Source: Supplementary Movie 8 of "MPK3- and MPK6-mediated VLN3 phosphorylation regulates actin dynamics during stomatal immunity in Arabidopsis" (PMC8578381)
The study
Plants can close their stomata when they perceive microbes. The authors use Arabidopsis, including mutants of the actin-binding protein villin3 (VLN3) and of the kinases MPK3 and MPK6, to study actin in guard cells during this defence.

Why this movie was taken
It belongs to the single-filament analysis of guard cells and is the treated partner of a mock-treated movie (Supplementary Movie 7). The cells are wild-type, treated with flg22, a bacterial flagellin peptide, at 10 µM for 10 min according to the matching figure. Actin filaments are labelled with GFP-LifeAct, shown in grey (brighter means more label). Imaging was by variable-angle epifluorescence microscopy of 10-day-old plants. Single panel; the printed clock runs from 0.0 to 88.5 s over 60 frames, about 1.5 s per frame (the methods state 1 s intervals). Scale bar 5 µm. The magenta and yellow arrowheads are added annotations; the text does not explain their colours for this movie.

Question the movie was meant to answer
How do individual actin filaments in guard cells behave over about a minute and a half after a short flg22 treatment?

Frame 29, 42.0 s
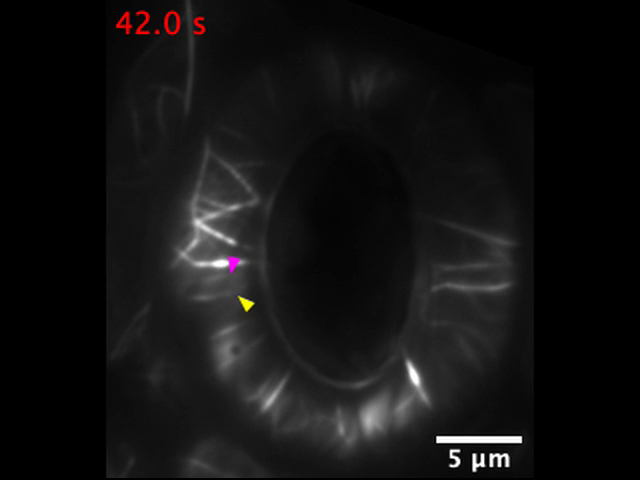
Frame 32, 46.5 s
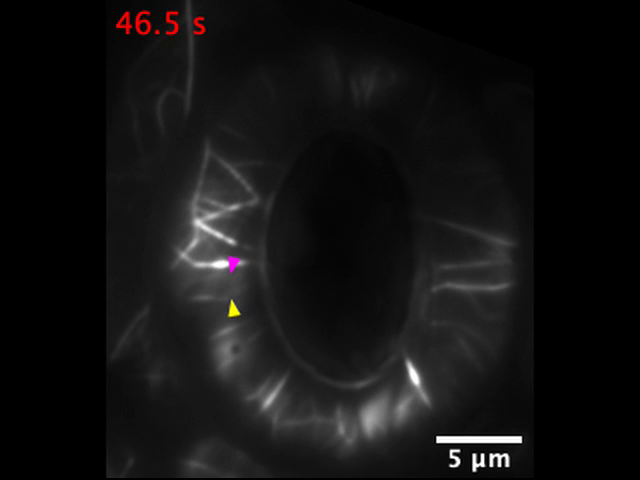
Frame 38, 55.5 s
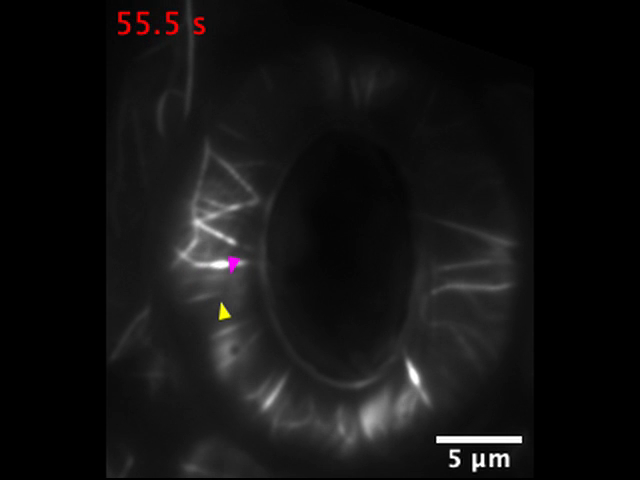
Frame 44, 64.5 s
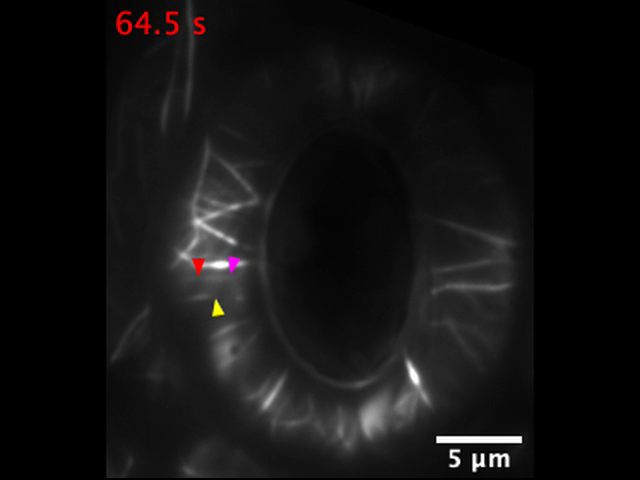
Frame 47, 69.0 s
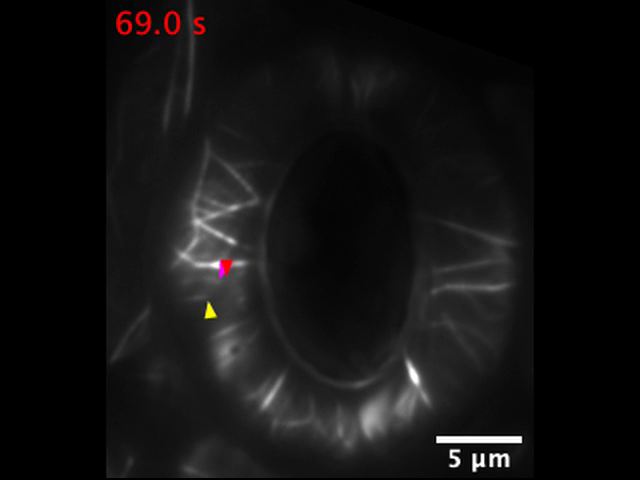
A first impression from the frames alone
A filament is lost in repeated small bites from its pore-side end while its outer-wall end stays put. Seen: the pore-side end drops back at about 36, 45, 52.5, 57, 66 and 70.5 s with pauses between, and the outer-wall part holds until the last seconds. Established: severing in plant cortical arrays often cuts along the filament and leaves separate fragments. Inference: repeated loss of short tip pieces of similar size, with no resolved gap or fragment, could mean severing confined to one end, stepwise peeling from the membrane, or a sub-resolution boundary such as crosslinker spacing. The bite size and fixed direction are not explained by the background.

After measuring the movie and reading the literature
Actin filament shrinks back from pore side
In a plant guard cell treated with a bacterial peptide, one thin actin filament is lost unevenly from its pore-side end while its outer end stays put, but a regular series of equal bites is not established because the reported times are those at which the authors' arrowhead was moved.

The cell is a wild-type Arabidopsis guard cell about ten minutes after flg22. The decisive test, a kymograph from unannotated frames, cannot be run: the arrowheads are burned into the movie and hide the filament tip at several of the claimed steps. What follows concerns one filament.

The direction of loss is real. With the arrowheads masked, the pore-side end moves from about x=242 at 33 s to 190 at 72 s and the filament is gone at 73.5 s, about 3 µm in 39 s or 0.08 µm/s. The outer end stays within about 4 px. Drift is below half a pixel and the only clear focus change comes later.

The regular bites are not established. All six listed times coincide with changes of the authors' yellow arrowhead. At most two of the six show a fast drop in the pixels. One, at frames 35-36, is doubtful because the same mask gives a false end at the same place on a full-length filament. The other, about 0.8 µm at frames 47-48, survives. At other positions the signal fades over several frames. A faint separate patch near the former tip makes the absence of fragments insecure.

One measurement went against my reading. A synthetic filament retreating smoothly under the same masks still looked smooth after frame 28, so masking alone does not make steps, and the real retreat is probably uneven. An annotator may also have moved the arrowhead because something happened.

The direction is not special to flg22. In the mock movie, one of five filaments I tracked also lost its pore-side end with the outer end fixed. In the other guard cell of the flg22 movie, none of three filaments retreated from the pore before frame 55. These are too few for any comparison of treatments.

The paper shows this same filament in Fig. 7a, with a red arrow near its pore-side end at 33 s, and calls it disassembly by numerous severing events. Figs 5, 6 and 8 and the Supplementary Information add no single-filament kymograph or step size. The nearest earlier work I opened measured severing and shrinking of single radial filaments in guard cells at 0.18-0.19 µm/s.

My reading is ordinary severing and shrinkage, uneven in time, with regularity supplied by the annotation. Peeling, tip-confined severing and crosslinker spacing remain untested. What is left as new is small: uneven loss from one end in one filament.

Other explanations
(1) True repeated severing confined to the tip: about 10%. For: fast drops at frames 35-36 and 47-48; smooth synthetic retreat does not become stepped. Against: only 1 jump is independent of the mask, sizes differ (9 and 13 px), gradual fading elsewhere.
(2) Peeling or tilting of the pore-side part out of the thin lit layer: about 12%. For: gradual fading at x 226-235; the filament straightens and tilts as its end is lost. Against: the remaining body stays near its original brightness until late. No depth information, so untested.
(3) Boundary set by crosslinker spacing: about 1%; no step-size regularity is measurable.
(4) Drift, whole-field focus or bleaching: about 2%. Drift under 0.5 px and focus change only at frames 56-57; 2 of 3 filaments in the other guard cell kept their pore-side end within about 4 px until frame 55, and the third moved the opposite way. Against: a slight rise in frame-to-frame change occurs at frames 45 and 48, the latter at the one secure jump, with little change in sharpness.
Frozen video blocks are unlikely: 43-80% of pixels there change every frame.

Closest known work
PMC6600335 (opened, passages), nearest: Arabidopsis guard cells, single-filament severing and shrinkage; radial filaments in open stomata shrink at 0.18 (dorsal-to-ventral) and 0.19 (ventral-to-dorsal) µm/s. Same behaviour and cell type; here flg22-treated and slower on average (0.08 µm/s). Left as new: only uneven timing in one filament.
PMC8578381 (source; passages read, figures viewed): the same filament, reported as severing.
PMC13280191 (opened, passages): Arabidopsis hypocotyl, slow pointed-end loss of about 0.2 µm/s and multiple severing; different cell type.
PMC9252579 (abstract only): modelled severing near barbed ends in animal lamellipodia; relevant only if the bites are real.
PMC6876572 (abstract only): about 100 subunits removed per CAP binding event, far smaller than these steps.

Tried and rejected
Idea that masking alone makes the steps: tested with a synthetic filament and not upheld after frame 28, although one mask can place a false end. Drift and focus do not explain the retreat. Frozen video blocks unlikely. Step fitting not done because the tip is hidden at claimed steps. Fixed-window intensities set aside because the filament tilts out of the windows. Tracking the neighbouring (magenta) filament failed because the bright bundle contaminates it. By eye I first saw no retreat in mock; tracking found one, so that statement was dropped. Cannot be run here: raw unannotated frames, faster imaging, labelled ADF or VLN3, mutants.

